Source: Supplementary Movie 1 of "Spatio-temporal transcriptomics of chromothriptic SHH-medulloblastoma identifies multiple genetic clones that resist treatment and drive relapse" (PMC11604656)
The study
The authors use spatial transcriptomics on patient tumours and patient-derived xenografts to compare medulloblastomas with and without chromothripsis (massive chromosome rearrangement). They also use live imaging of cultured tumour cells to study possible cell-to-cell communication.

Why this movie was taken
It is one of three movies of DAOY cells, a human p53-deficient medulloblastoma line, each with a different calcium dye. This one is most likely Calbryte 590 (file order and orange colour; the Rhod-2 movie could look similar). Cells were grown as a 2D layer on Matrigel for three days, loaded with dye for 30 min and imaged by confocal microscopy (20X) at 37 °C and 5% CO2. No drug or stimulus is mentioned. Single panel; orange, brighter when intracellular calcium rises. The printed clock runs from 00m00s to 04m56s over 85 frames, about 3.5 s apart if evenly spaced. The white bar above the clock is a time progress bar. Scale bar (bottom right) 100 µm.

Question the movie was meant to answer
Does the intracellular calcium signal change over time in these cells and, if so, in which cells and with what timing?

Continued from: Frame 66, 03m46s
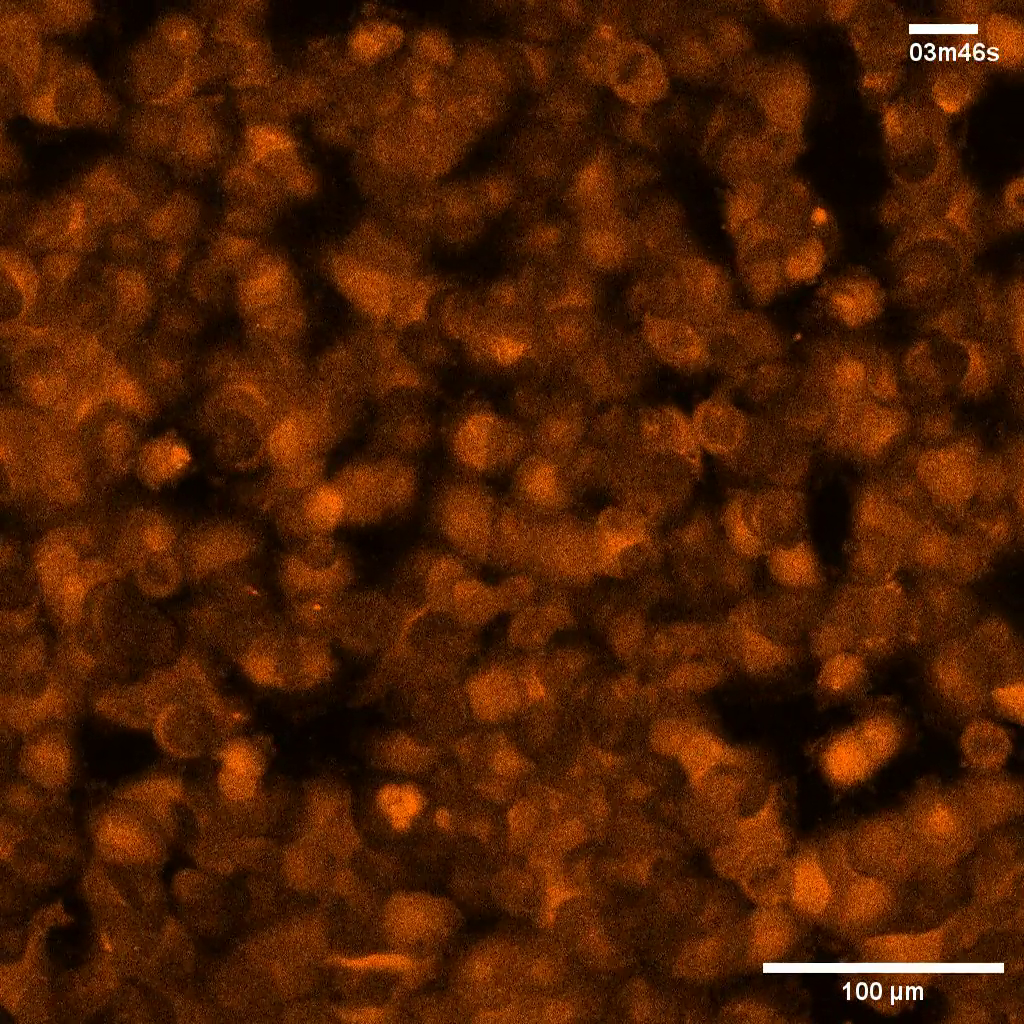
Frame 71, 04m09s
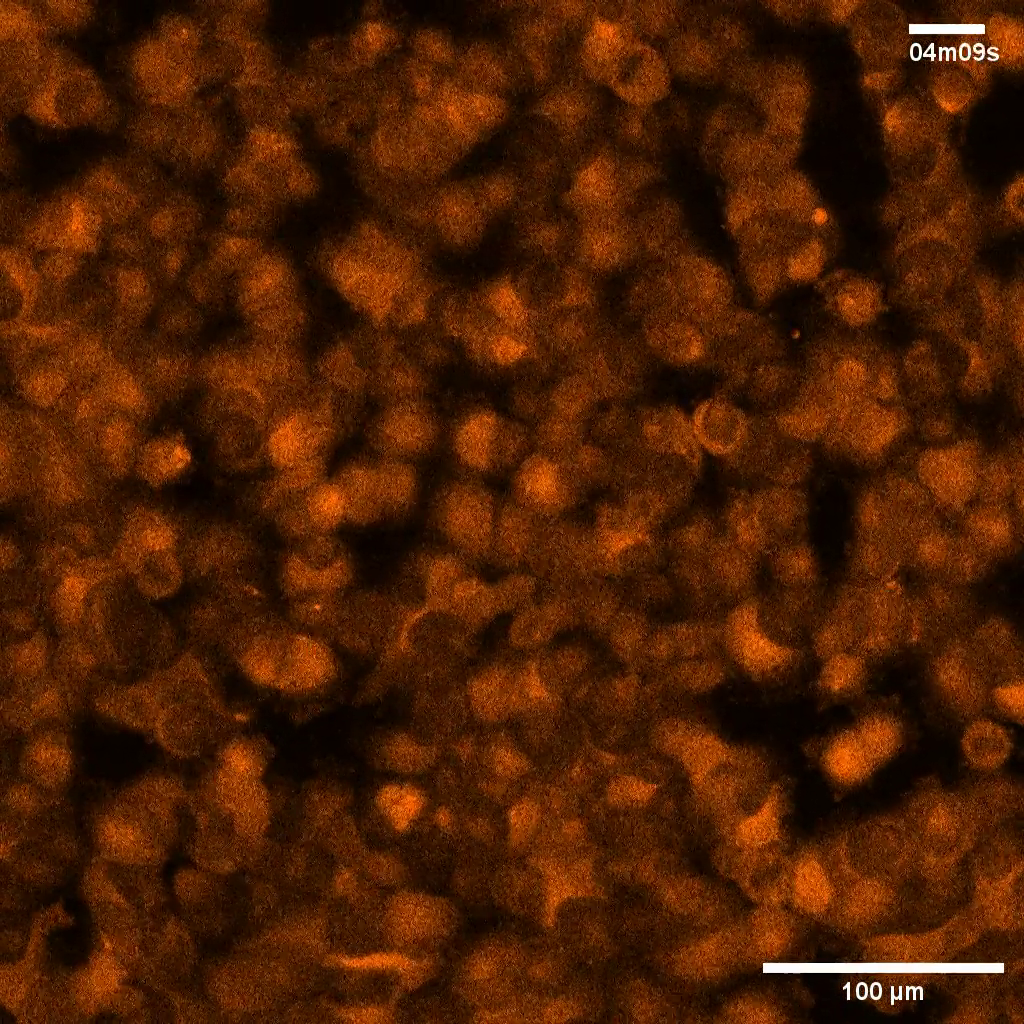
DAOY cells keep starting calcium transients independently while others clear theirs. Left of and above the centre, the broad cell beside the upper-left gap, active at 103–111 s, brightens again by 234 s and stays high past 243 s, so release or entry probably keeps pace with pumping. A cell beside the lower-left gap, about 160 µm away, also brightens by 234 s as its dark notch fills, so reshaping may contribute. Most cells between them stay steady, favouring coincidence over a wave.

Clearance overlaps these rises: the compact left-of-centre cell fades from 234 s, and the cell at the slot-shaped gap's lower end has lost about half of its rise by 241 s and is near rest by 249 s. Near the lower-left corner, the cell that fired at 56 and 156 s switches on for a third time between 234 and 241 s, some 85 s after the second. It has come partly down by 249 s but is still raised, the same peak followed by a plateau as before. Recurrence with a similar shape suggests that each cell's stores, channels and pumps set its own response.

Above the large lower-right gap, a crescent reappears at 249 s beside a dark round area, as at 119 s. This recurrence could be repeated signalling, but squeezed cytoplasm or focus could produce it too.

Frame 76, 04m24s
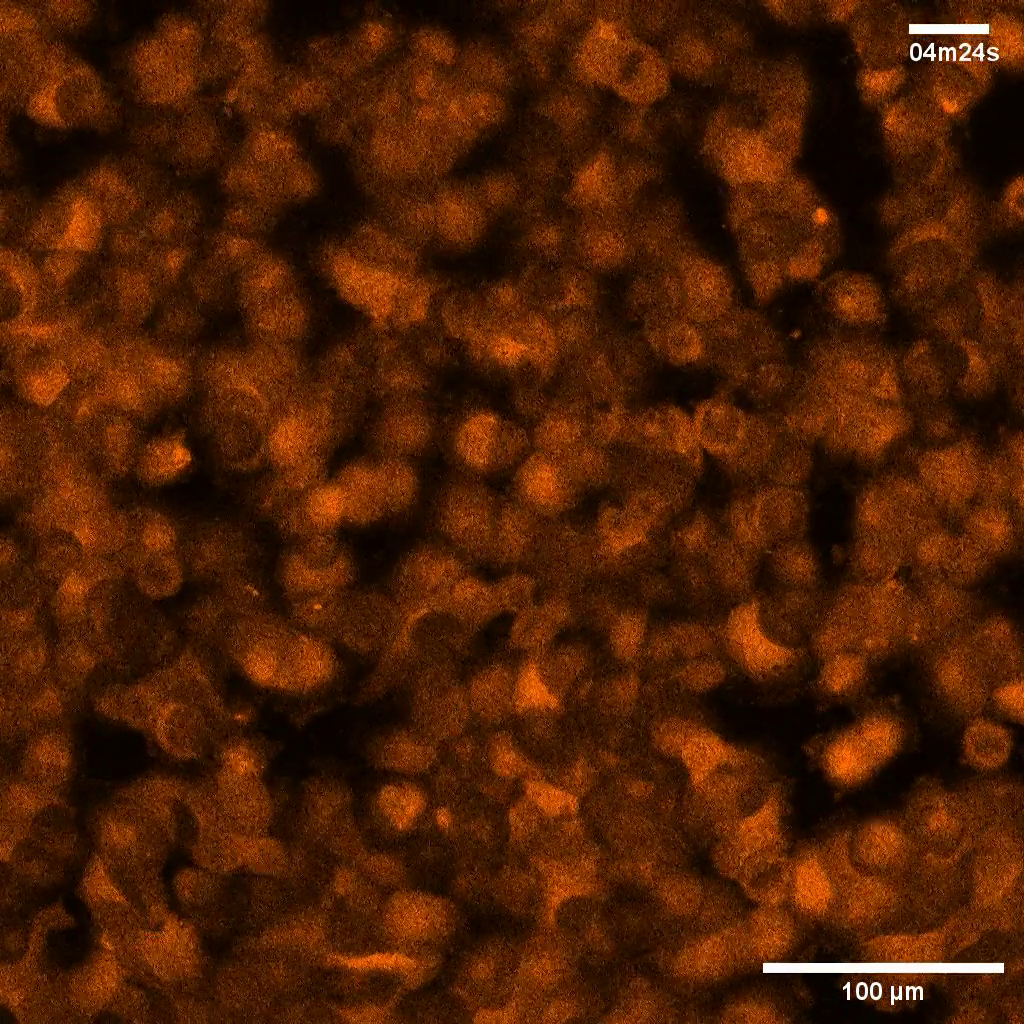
DAOY cells keep starting staggered calcium transients, and neighbours now fire in orders that differ from their earlier ones, which argues against a fixed relay. Right of centre, the broad cell brightens by 251 s and its curved neighbour, about 20 µm away, by 256 s; at 64–79 s and 154–160 s the curved cell went first. Near the lower-left gap, one cell rises by 256 s and another, about 40 µm away, by 260 s, whereas at 141–171 s the second went first. Gap junctions or released ATP could still nudge timing, but cells firing on their own cycles would produce such changing lags.

Below the centre, a wedge-shaped cell brightens at 256 s, is strongest by 260 s and stays high at 264 s, when a second cell about 45 µm away also stands out. Dark round areas sharpen beside some of these cells, so squeezed cytoplasm or focus may add to the signal.

A cell beside the long upper-right gap also brightens by 264 s, too far away to belong to any of these groups. The cell left of the centre dims, fitting calcium clearance. The crescent above the large lower-right gap persists throughout, unlike a brief transient; prolonged calcium elevation or, more simply, its squeezed shape could maintain it.

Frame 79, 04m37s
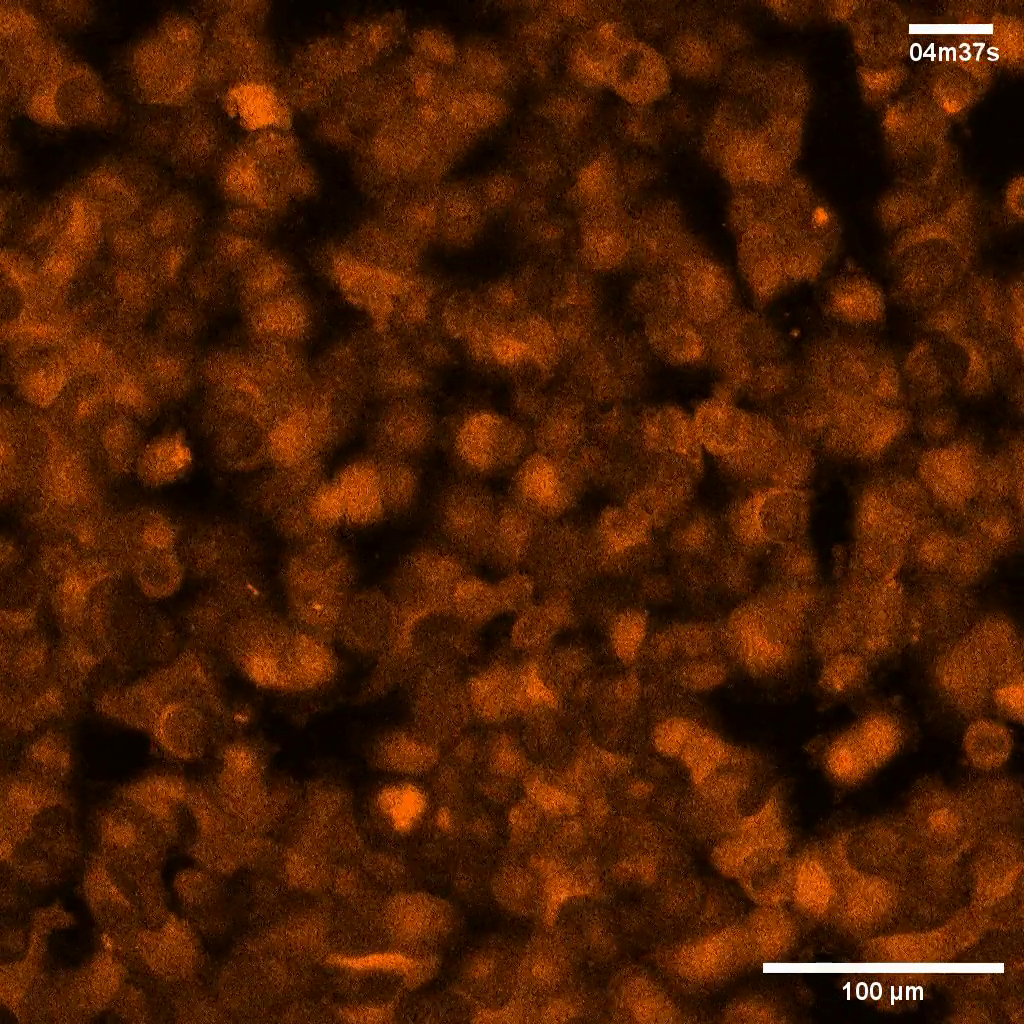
DAOY cells start new transients at widely separated sites, and the small cell below and right of the centre begins its third long one. It rises from 264 s, peaks at 270 s and partly falls by 277 s, about 95 s after its previous peak near 175 s. The wedge-shaped cell about 45 µm away has been high since 256–260 s, so this time it leads, as at 86–90 s but not at 175–185 s; the changing order argues against a simple relay. The wedge-shaped cell holds its calcium up to 270 s, when the compact cell touching it also brightens; both then dim by 277 s. Gap junctions could carry calcium or IP3 between them, but the neighbour's late onset equally fits independent firing.

A compact cell in the upper left, quiet for the first four minutes, switches on steeply between 264 and 270 s, roughly trebling its signal, and stays high. A regenerative release fits this best. The lobed cell in the lower layer brightens between 270 and 277 s as its lobes draw together, so calcium may accompany its reshaping, though compaction or focus could concentrate the dye too. No front links these sites.

The crescent above the large lower-right gap softens as its dark neighbour fills in, favouring shape or focus over sustained calcium elevation.

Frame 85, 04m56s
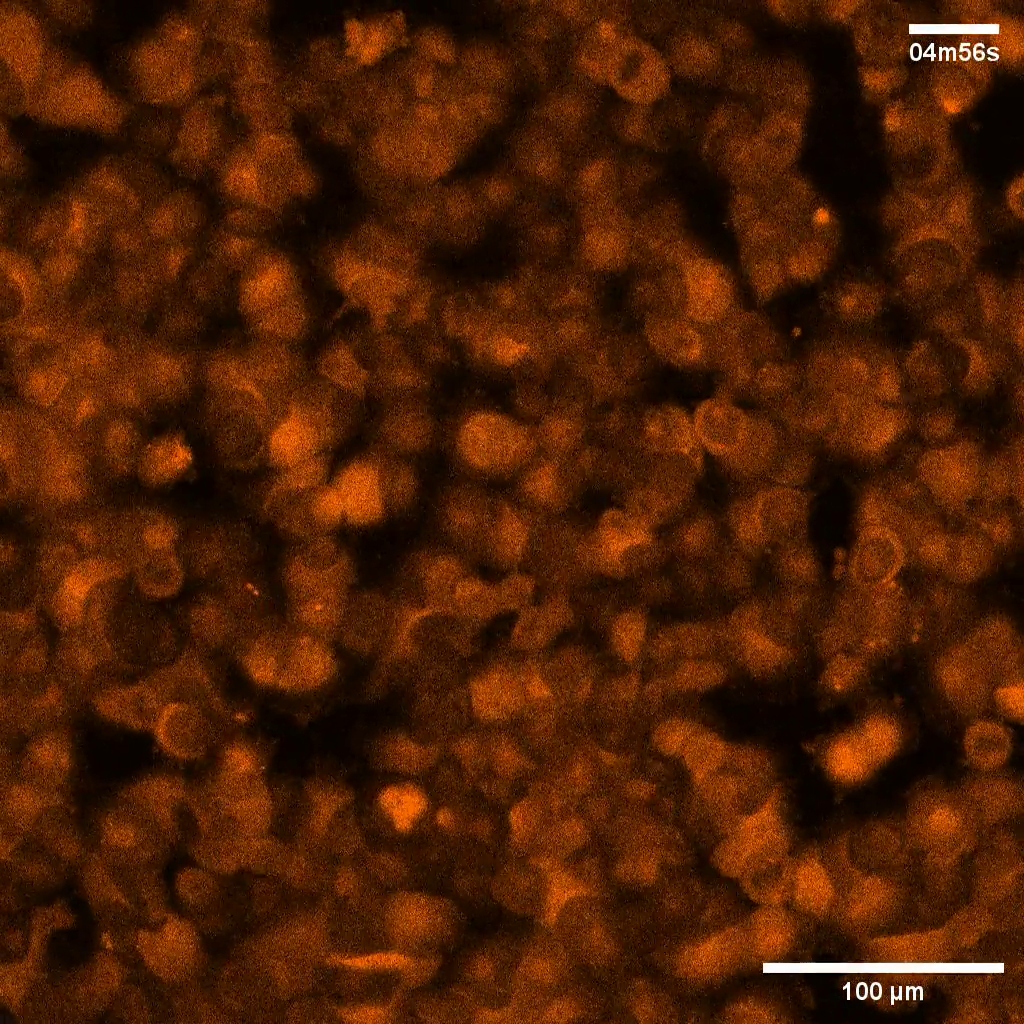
DAOY cells end the recording as they began, raising and clearing calcium on separate schedules. The compact upper-left cell that switched on by 270 s has lost about half of its rise by 281–283 s and is near rest by 290–292 s, fitting release followed by about 20 s of pumping. A broad area below the centre brightens at 281 s and fades by about 290 s.

Left of centre, the cell that was bright at the start and again near 175 s strengthens from 277 s and is still rising at 296 s. Another, about 40 µm away, stands out by 290–292 s. A slow relay is possible, but no wave spreads from them. Cells at the upper edge and along the lower-right gap brighten by 287 s and stay raised.

A ring beside the slot-shaped gap and a left-hand crescent appear around darker areas, so reshaping or focus could explain both. The lobed cell separates into lobes again while still bright, weakening any tie between calcium and its reshaping.

Over five minutes, calcium signalling looks spontaneous and unsynchronised across the layer. Many active cells fire two or three times, mostly 65–105 s apart, and neighbouring cells do not keep a constant order; local coupling remains unproven.

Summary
DAOY cells hold cytosolic calcium low by pumping it out of the cell and into the endoplasmic reticulum. A transient starts when store release or entry outpaces those pumps, and ends as they catch up. In this crowded layer, scattered cells did this without any mentioned stimulus, from the first rises at 5–11 s to the last at 283–292 s, while most neighbours stayed steady.

A typical rise lasted about 24 s at half height (middle half 18–34 s), with a faster rise than fall. An upper-edge cell peaked at 13 s and was near rest by 24 s; an upper-left cell trebled by 270 s and was near rest by 290 s. A lower-left corner cell gave a sharp peak and then a plateau each time. Many cells repeated: the corner cell at 56, 156 and 241 s, and a small cell below and right of centre at 90, 175 and 270 s. IP3-receptor release followed by recovery could explain this, but the dye cannot identify the source. Several nearby pairs rose in sequence, yet their order changed from one round to the next and no wave crossed the layer. Part of the brightness change probably came from cell reshaping or focus.

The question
Yes for change over time, and largely for timing. The signal rises and reverses in individual cells across the layer, without detectable synchrony. The most variable sites often brightened two or three times, at intervals of about 65–105 s (median 84 s). Those intervals are more even than random firing with a 20 s dead time would give, but a recovery period of about 50 s explains them equally well, so this is not proof of a clock. The still frames agree only in part: a left-of-centre cell is bright at 00m00s, dimmer at 01m19s, 02m16s and 03m46s, and bright again at 04m56s, but it also peaked near 02m55s.

The movie does not settle which cells are active overall, since crescents and rings around dark areas may reflect shape or focus, and frames come 1–7 s apart. Communication remains unproven. Sites more than 25 µm apart share no timing on average, and neighbours reversed order at 64–79 and 251–256 s, at 86–90 and 175–185 s, and near the lower-left corner. Occasional or weak coupling is not excluded. The companion Fluo-4 and Rhod-2 movies show similar spacing and no clear synchrony either.

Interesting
Active cells seem to need recovery before firing again. The usual gap is over a minute, though one upper-left cell repeated after 28 s and a curved cell right of centre after 13 s. In HEK293 cells, IP3-driven spikes have irregular intervals made of a recovery period plus a random wait (PMC12373179), which would fit here. Confidence is moderate, with two to four events per cell. Test: track cells for an hour with a genetically encoded sensor, then block SERCA, IP3 receptors or entry.

A round cell below the foot of the long upper-right gap stayed bright from about 28 s to beyond 240 s, far longer than its neighbours. This could be sustained calcium entry, poor pumping or a change in cell height. Confidence is low. Dark round areas beside bright crescents also appear and fill in, as in the cell near the centre that is half-dark at 02m16s and filled by 03m46s; they could be vacuoles, blebs or poorly loaded neighbours. Test: z-stacks with membrane, nuclear and endocytic markers, and a calcium-insensitive dye as a reference.

The lobed lower cell repeatedly separates and merges its lobes without a consistent calcium change. This fits blebbing driven by actomyosin, or stress. Confidence is moderate for reshaping, low for cause. Test: image actin and a viability dye with calcium, and inhibit ROCK.

